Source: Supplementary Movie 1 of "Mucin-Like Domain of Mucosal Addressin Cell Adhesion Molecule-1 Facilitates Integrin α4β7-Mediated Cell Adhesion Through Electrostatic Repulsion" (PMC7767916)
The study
The authors infuse human 293T cells stably expressing integrin α4β7 into a flow chamber and film how they behave on coated surfaces. They test whether negative charge around MAdCAM-1, the ligand of α4β7, influences the cells' behaviour. Heparan sulfate (HS), a highly acidic polysaccharide, is used to mimic the negative charge near cell surfaces.

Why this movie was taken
Here the dish is coated with HS alone (100 µg/ml) and blocked with BSA, with no MAdCAM-1; other movies use MAdCAM-1 with or without HS. The medium contains 1 mM calcium and magnesium. Single panel, greyscale; no fluorescent marker is described. In the general protocol, cells accumulate for 30 s at 0.3 dyn/cm² and 10 s at 0.4 dyn/cm², then shear doubles every 10 s from 1 to 32 dyn/cm². Which part the movie covers, the frame interval, flow direction and scale are not stated.

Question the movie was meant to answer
How do α4β7-expressing cells behave under flow on a surface coated only with HS?

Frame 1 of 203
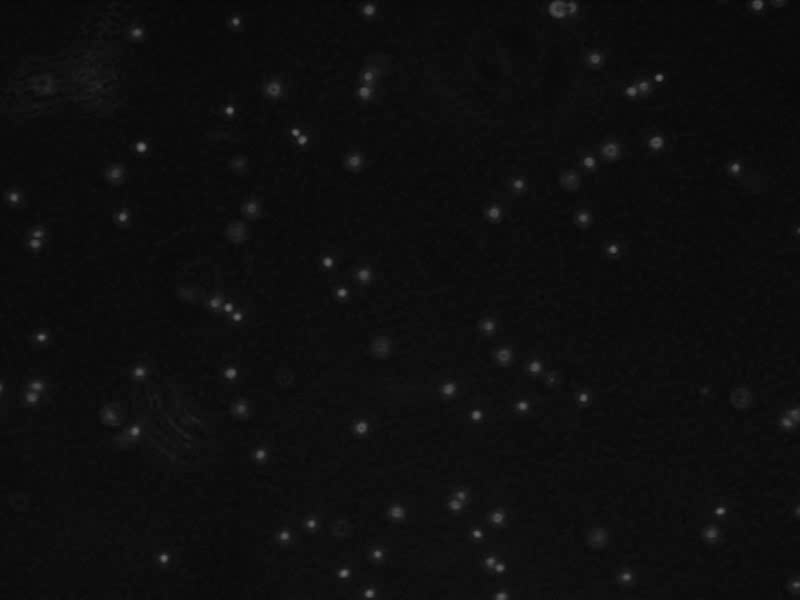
The 293T cells here carry integrin α4β7, the receptor lymphocytes use to brake on gut venules. In vivo its ligand MAdCAM-1 sits on the endothelium, and α4β7 supports both rolling, through short-lived bonds, and firm arrest once activated. Divalent cations at the integrin's metal-ion sites tune this: in other work, calcium with magnesium generally favours the low-affinity, rolling state. This dish carries no MAdCAM-1, only heparan sulfate, whose sulfate and carboxylate groups mimic the acidic coat near cell surfaces, over a BSA block. The experiment therefore asks whether that negative charge alone gives the cells a foothold, or whether they simply travel with the fluid while shear drags on them.

At this moment several dozen cells are scattered through the chamber as rounded singles, doublets and short chains, with no sign of spreading. The small groups are probably cells that stayed together after detachment from culture, or met in suspension. Some cells are compact and sharp while others are faint, broad or ringed, so they probably lie at different heights, with some still suspended above the floor. One frame cannot separate bound cells from settled or drifting ones; displacement over the coming frames will.

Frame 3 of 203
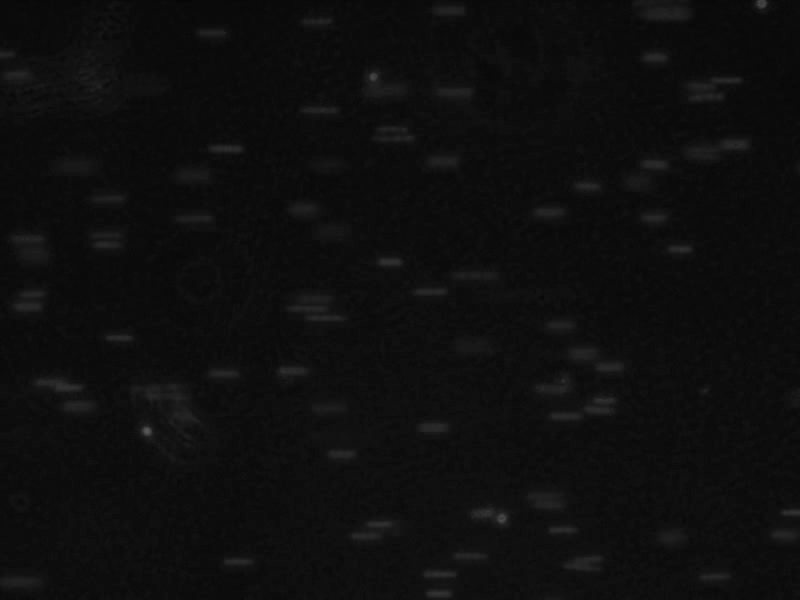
The flow has now taken hold, and most α4β7 cells are going with it, so heparan sulfate without MAdCAM-1 gives them little to grip. They first shift by about half a cell diameter, then almost all stretch into parallel downstream streaks, typically travelling six to seven cell diameters while smearing within the exposure. They don't travel equally far, as expected if cells higher in the shear gradient ride faster fluid.

A few cells resist. Four stay round and have barely advanced, and one of these is left behind as its neighbour sweeps away. A much dimmer, ringed body also lags, sliding only about one cell diameter downstream while the cells around it leave. Brief retention suggests weak contact with the floor, possibly between heparan sulfate and cell-surface proteins, including the integrin, though nonspecific sticking or friction would look the same. Specific α4β7 bonds are hard to invoke without their ligand. Whether the laggards creep, roll or stay arrested needs later frames.

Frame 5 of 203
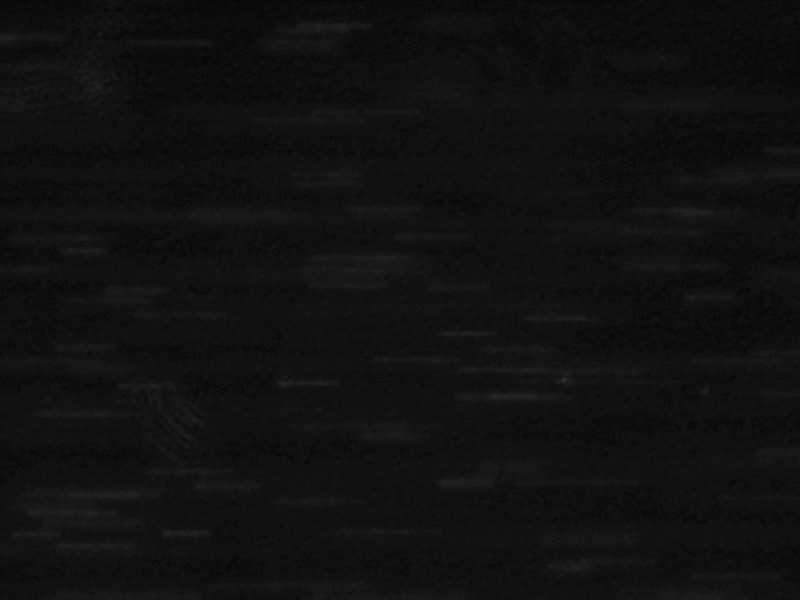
The α4β7 cells lose what little hold they had on heparan sulfate and now travel freely with the faster flow. The four round laggards from the last note are gone from their positions by the next frame, so their retention was transient, not firm arrest. If there were bonds, they were too few or too weak to bear the rising drag, as expected without MAdCAM-1; settled cells resting on the floor would leave just as easily.

The moving cells smear over roughly twice the earlier length or more, many over five to ten cell diameters. Nearly all of that acceleration comes in the first step, with little further change after it, consistent with flow ramping up and then steadying. Streak lengths still vary, probably reflecting different heights in the shear gradient.

The dim ringed body is the exception: after its one-diameter slide it has stopped and now holds its place as cells stream past. It is therefore something attached to the floor, but it is far dimmer than the cells were, so it is more likely a fragment or a small, perhaps damaged, cell than a captured intact one. Two fainter specks were already in place before the flow and have not moved. No clear rolling or new capture is seen.

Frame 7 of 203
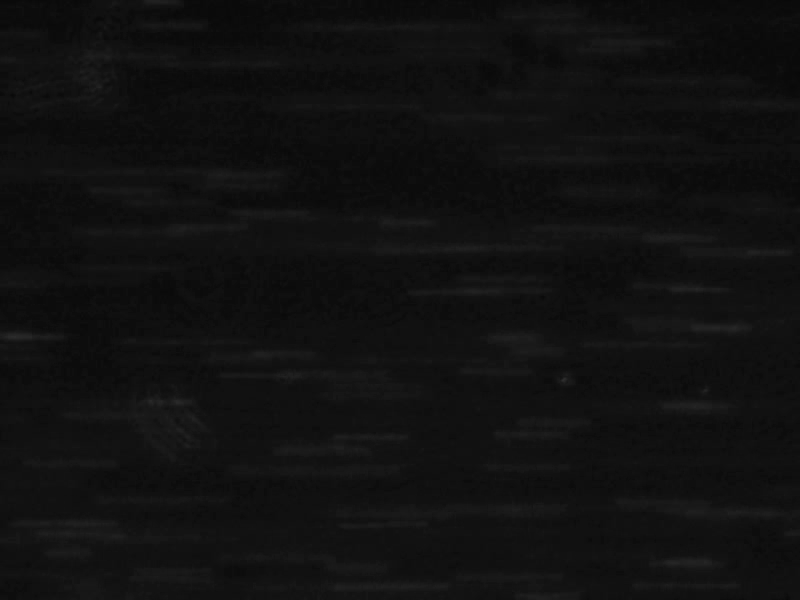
The α4β7 cells remain in free transit over heparan sulfate, with no visible change in behaviour. Their streaks are about as long and as varied as before, so the flow looks roughly steady. Cells move too far between frames to be matched one to one, but fresh ones keep crossing the surface and none clearly stops to leave a compact, round body.

Failure to capture fits the missing MAdCAM-1: with no ligand to engage α4β7, nothing specific balances the drag. Heparan sulfate may even discourage contact, since 293T cells probably carry a negatively charged, sialic acid-bearing coat that the polyanion would repel, though these frames cannot test that. The evidence is also limited by speed, because fast cells have little time to form bonds and many may pass above the floor. Slower flow would be a fairer test of capture.

The small body that slid at flow onset still holds its new place, so some weak attachment to this floor is possible, but it is too dim to count confidently as an arrested cell. The second speck was there before the flow and is probably debris or a surface mark.

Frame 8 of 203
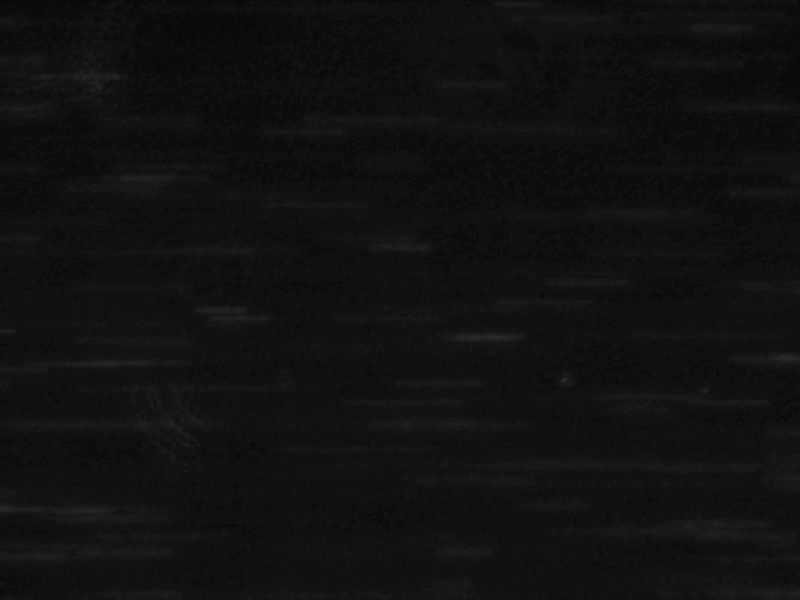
The α4β7 cells still do not engage heparan sulfate, and their behaviour is unchanged over this step. A different set of cells crosses the surface as parallel streaks of similar length and spread, so the drag is probably about the same and none has visibly slowed into rolling or arrest. A cell forming even intermittent tethers should leave a shortened streak or a compact body held between frames, and no new one clearly appears. The shorter streaks are better explained by cells travelling nearer the floor, where fluid is slower, although weak, brief contacts within one exposure cannot be excluded.

The two fixed specks remain exactly in place as cells pass close by, which fits debris or surface marks better than rolling cells. A third, very faint spot is now discernible where a streak lay before, so it was probably already there and masked, and is too weak to count as a capture.

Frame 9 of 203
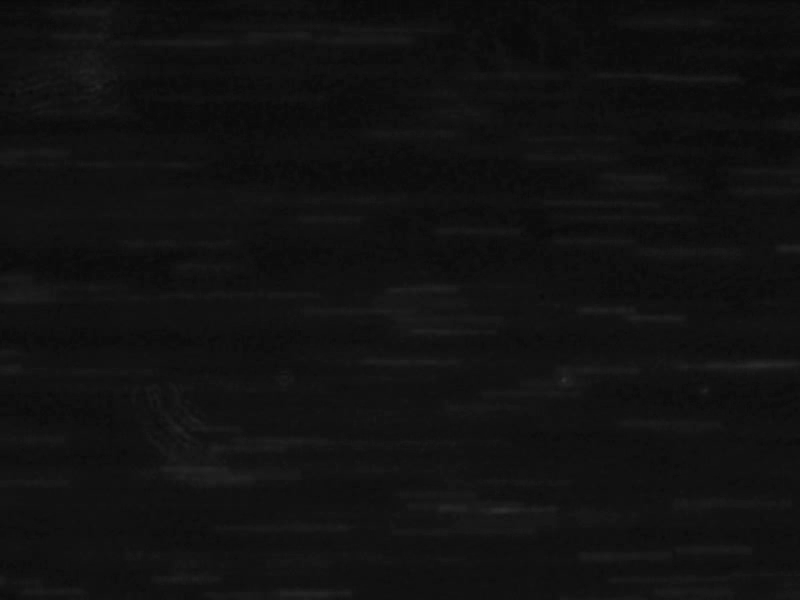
The α4β7 cells still stream over heparan sulfate without being caught, and a few slower ones can now probably be followed, correcting my earlier remark that none could be matched between frames. Two neighbouring cells with short streaks seem to reappear in the same flow lanes about half a field downstream, and a third short-streaked cell makes a similar jump. Even these slower cells therefore keep moving rapidly, so their short streaks don't indicate rolling on bonds, which would normally cut their speed far more.

The two neighbours also drift apart, one gaining slightly on the other, so they are separate cells rather than a bound doublet. They probably sit at slightly different heights in the shear gradient, although a brief contact slowing one of them can't be excluded. No newly arrested cell appears, and the fixed specks are unchanged. With no MAdCAM-1 to engage, the integrin shows no detectable braking here.

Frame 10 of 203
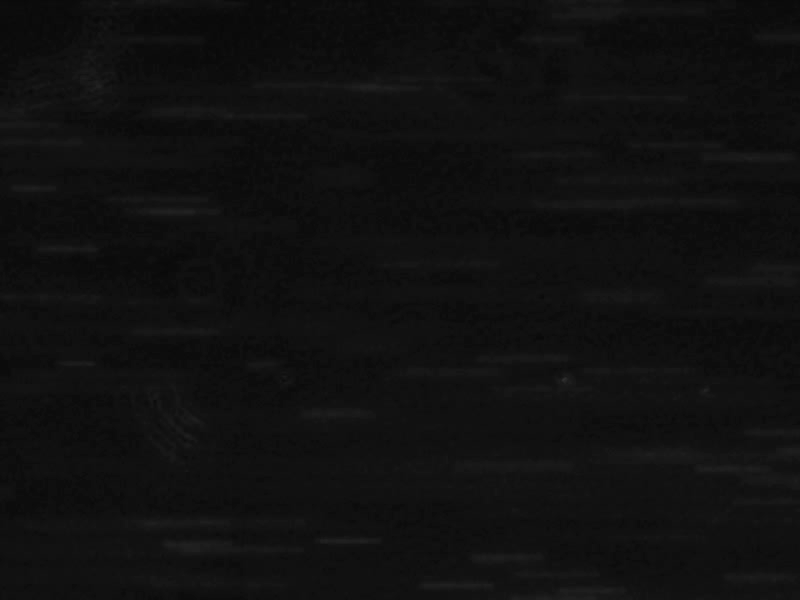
The α4β7 cells keep travelling freely over heparan sulfate, with no sign of capture. The two slow neighbours from the last note are no longer in their lanes, so they probably left the field rather than slowing or stopping. Different cells have replaced them.

A few of the newcomers leave streaks only about half as long as most, so they are moving more slowly. They probably travel closest to the floor, where the fluid is slowest and the wall adds drag, which makes them the cells best placed to test the coating. Even these are smeared over a few cell diameters within one exposure, which looks too fast for sustained rolling on bonds, though a brief touch can't be excluded.

The fixed specks are unchanged. A very faint ring on the upstream side shows through again; it was already there when the cells first began to move, so it is a stationary mark rather than a newly arrested cell.

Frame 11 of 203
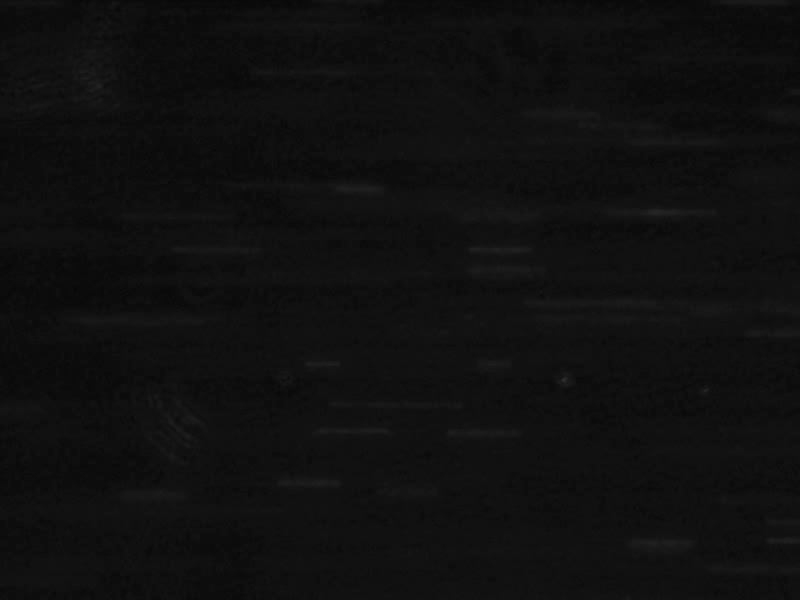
The slowest α4β7 cells keep moving steadily over heparan sulfate, which weakens the idea that brief touches are slowing them. About six short-streaked cells can probably be matched to the previous frame by flow lane and streak length. The slowest two, which share a lane, advance roughly a third of the field, and the fastest matched cells more than half. For each cell, the distance travelled is about seven times its streak length, so its speed during the exposure agrees with its average speed between frames. A cell that repeatedly tethered and released should break this proportion, although a very short touch could still be missed.

Differences in height above the floor therefore remain the simplest explanation for the range of speeds, though size and small clumps may contribute. Clear streaks fall to roughly half their earlier number in this one step, so the supply of cells from upstream is starting to dwindle; none of the missing ones has been left on the floor. Without MAdCAM-1, even the cells probably nearest the coating show no detectable integrin braking.

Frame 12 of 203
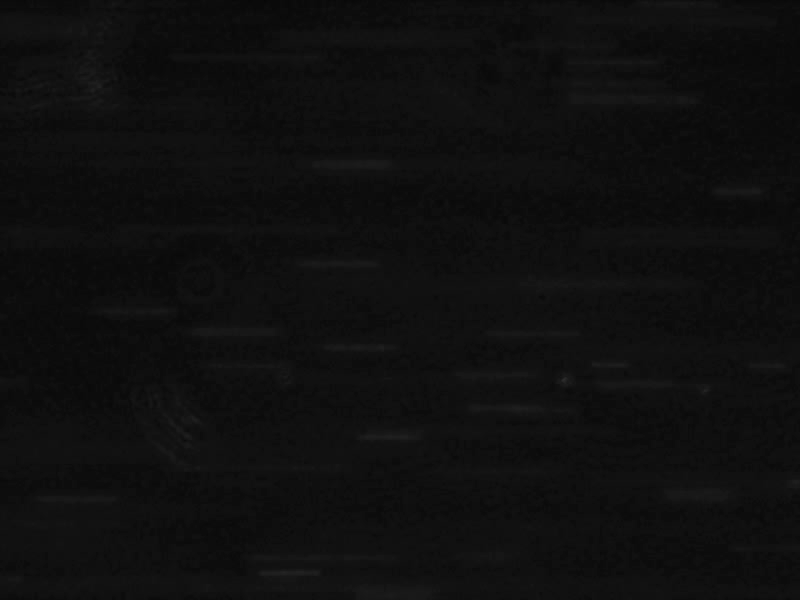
The slowest α4β7 cells keep a steady pace over heparan sulfate, giving the clearest evidence yet that the coating is not braking them. The short-streaked pair sharing a lane in the last note can probably be followed for a third frame. Both again advance about a third of the field, with streaks of nearly unchanged length. The rear cell gains slightly on the front one, so they are separate cells with slightly different speeds, probably from a small difference in height or size.

Two other matched cells travel about half to two-thirds of the field, and longer streaks again go with longer jumps. Integrin tethering should instead make a cell's speed stutter, though stops much shorter than the frame interval could escape notice.

No moving cell becomes a held, round body. The ring stays in place and is somewhat clearer, but its weak, broad outline suggests an out-of-focus mark more than a captured cell.

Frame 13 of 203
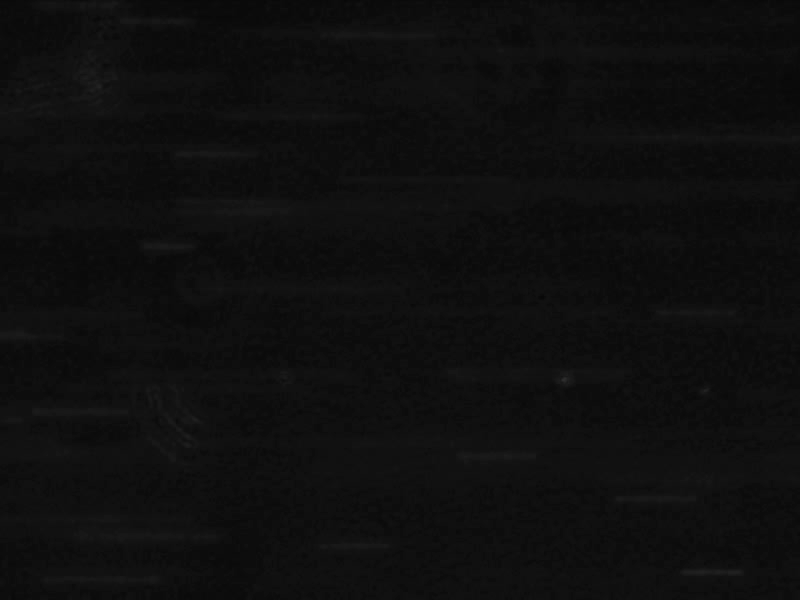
The α4β7 cells keep moving over heparan sulfate without measurable braking, and the link between speed and streak length now holds in a fresh set of cells. Three can probably be matched by lane and streak length: one advances just over half the field, and two with longer streaks advance roughly 70%. Each jump is again about seven streak lengths, as in the earlier matches, so the flow has not visibly changed and none of these cells shows a lasting pause. They also stay in their lanes with nearly unchanged streak lengths, as expected of cells carried at steady heights in the shear gradient.

The slow pair from the last note is gone; at its previous pace it should have left the field, so this doesn't imply detachment or capture. No new cell is held. The small specks remain fixed, while the ring has faded again, so its apparent sharpening was probably flicker and gives no evidence of a cell settling or binding.

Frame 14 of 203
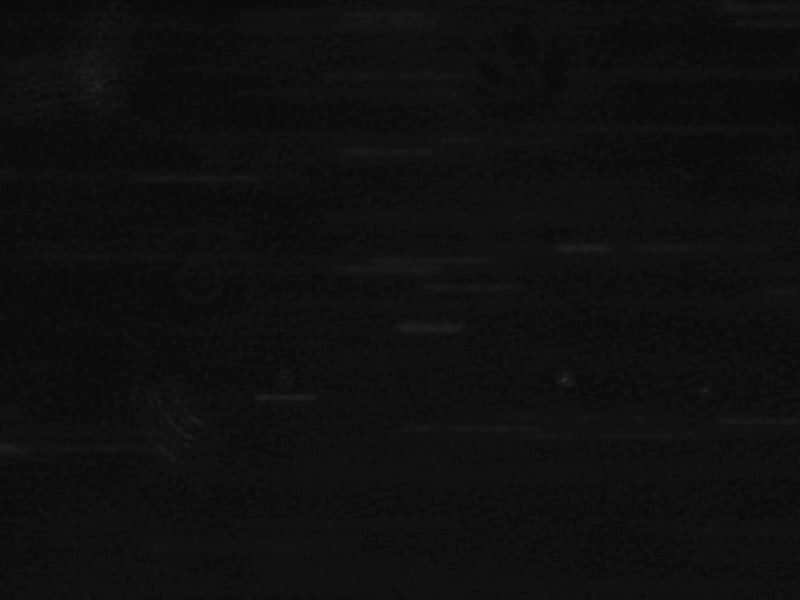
The α4β7 cells still pass over heparan sulfate without being held. Only one match to the previous frame is convincing: the cell with the shortest streak near the upstream side has kept its lane and streak length and moved about half the field. Its jump is roughly eight streak lengths, close to the earlier ratio given how hard the faint ends are to measure, so this slow cell shows no lasting pause. Most other cells were far enough downstream, or fast enough, to have left the field.

Two short-streaked cells now lie mid-field with no earlier counterpart. At their apparent speed they would have been just upstream of the view, so they have probably been carried in rather than released from the surface. One is clearly broader, perhaps a larger cell, a small clump or one out of focus, and it still smears within the exposure.

The specks remain fixed and the ring is discernible again, which fits flicker of a stationary mark. There is still no visible capture without MAdCAM-1.

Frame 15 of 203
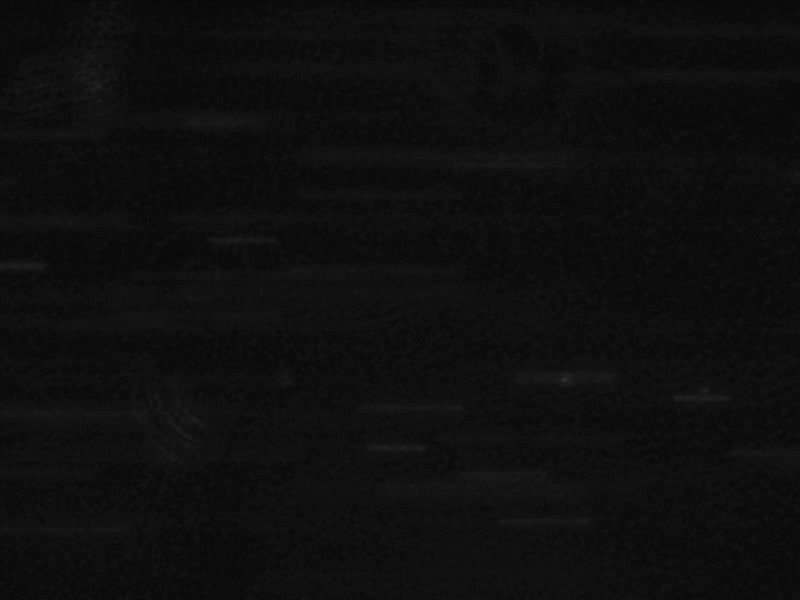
The α4β7 cells still ride over heparan sulfate without being held, and one of the two short-streaked newcomers from the last note can now probably be followed. It keeps its lane and streak length and advances about half the field, again roughly seven streak lengths, so it shows no lasting pause. The broader newcomer is gone; at the pace implied by its streak it should have left the field, so its loss says nothing about binding. New short-streaked cells have probably been carried in from upstream.

A broad, faint streak overlies the small attached body. This could be mistaken for a fresh capture, but the body was there before, unchanged, and the streak extends to both sides, so a cell is most simply passing across it in projection. The matched cell likewise passes close beside another speck. Neither the body nor the speck shifts as cells go by. The cells themselves show no visible MAdCAM-1-independent arrest here.

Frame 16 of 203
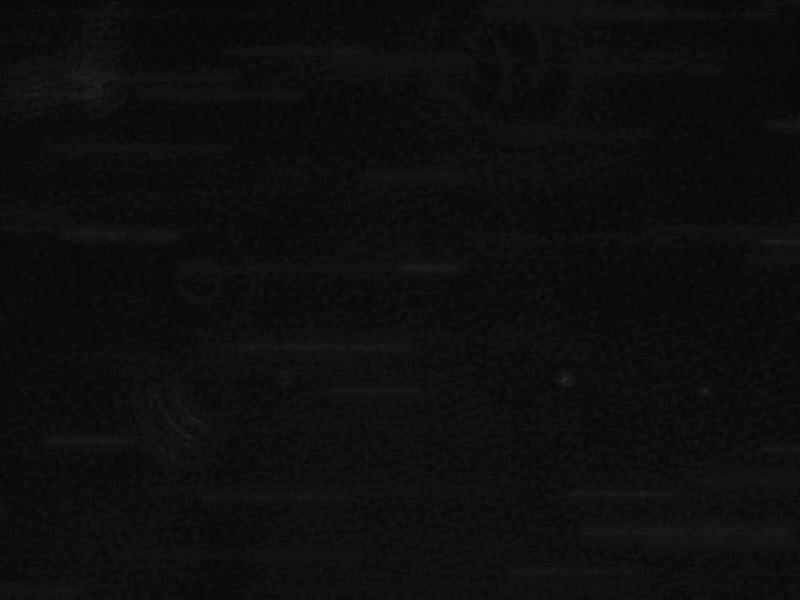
The α4β7 cells still travel over heparan sulfate without being held, and three short-streaked cells can probably be followed into this frame. Two advance about half the field, and the third, with a longer streak, about 70%. Each keeps its lane and jumps roughly seven to eight streak lengths, although two now run partly out of view. That again fits cells carried at steady speeds set by their height in the flow, with no lasting pause from bonds.

The broad streak that overlay the small attached body has gone, leaving the body unchanged. This supports the reading that a cell was passing across it in projection. The speck beside the other passing cell hasn't shifted either.

The weak ring on the upstream side is discernible again in its old place. It does not move with the stream and was present when the flow began, so it is a stationary mark and not a capture.

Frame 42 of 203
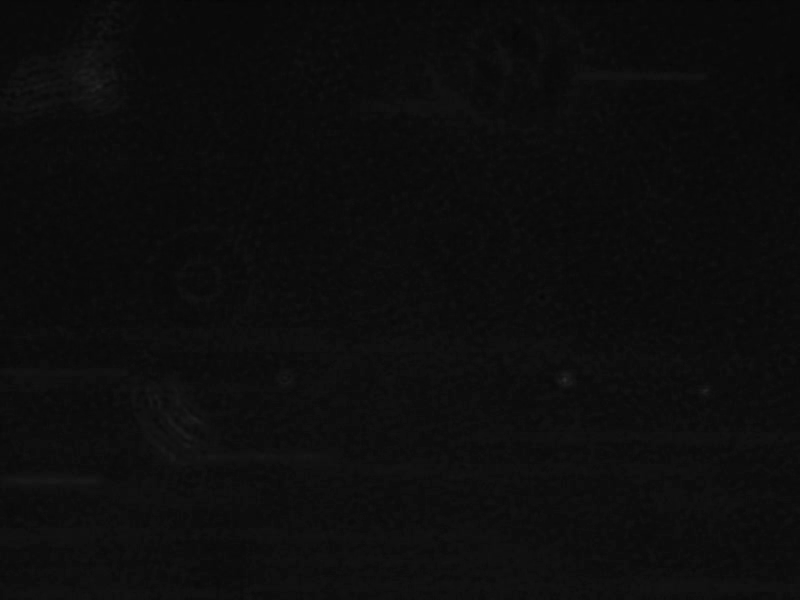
The passing population of α4β7 cells thins sharply over this interval, and heparan sulfate keeps none of them. Twenty or so streaks fall to only a handful, with most of the loss in the first third, yet no compact, round cells accumulate. The cells have therefore been washed through rather than captured. The supply from upstream has probably dwindled as cells settled near the floor are cleared and cell-free medium follows, although the infusion schedule is unknown.

The few remaining cells still smear into streaks of varied length, some short and some long, with no consistent shift that would show a change in flow or a move into rolling.

The upstream ring does persist, but it stays fixed, broad and concentric while cells pass it, so it is more likely an out-of-focus optical mark than a bound cell. The specks are equally unchanged. With no MAdCAM-1, negative charge alone gives these cells no visible lasting foothold.

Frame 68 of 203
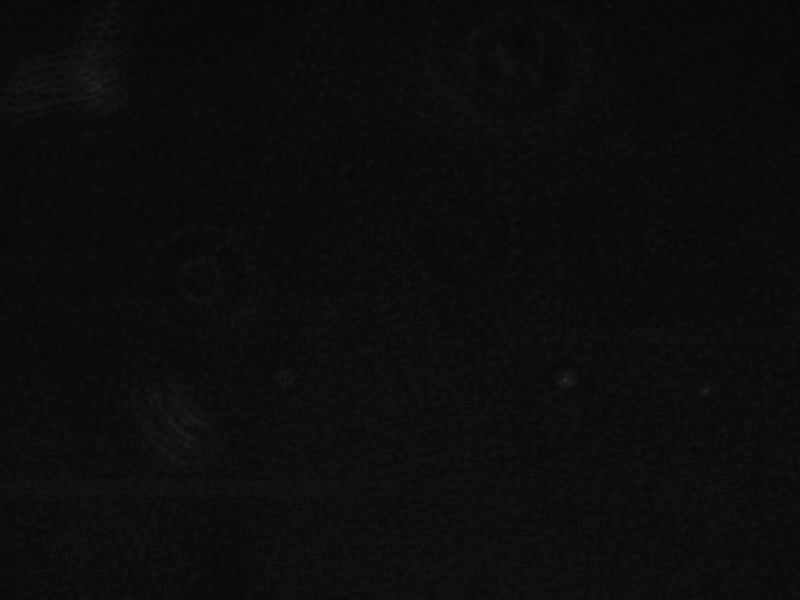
The few α4β7 cells still passing over heparan sulfate probably speed up late in this interval, and none stays behind. Until shortly after frame 60, short, sharp streaks about 10 cell diameters long keep appearing among longer ones, as they did before. From about frame 64 most crisp streaks instead span a third of the field or more, and they are fainter because the same light is spread further. Loss of slow cells near the floor could mimic this, but a rise in flow fits the fairly sudden change better.

The cells have not almost finished washing through: several faint streaks still cross in each frame at the end, and the total cell light falls only modestly over the interval. The supply is therefore thin but continuing.

No round cell joins the fixed marks. Faster transit leaves each cell less time to form a bond, so this stretch tests new capture only weakly. It does show that drag on anything held is probably rising while nothing accumulates.

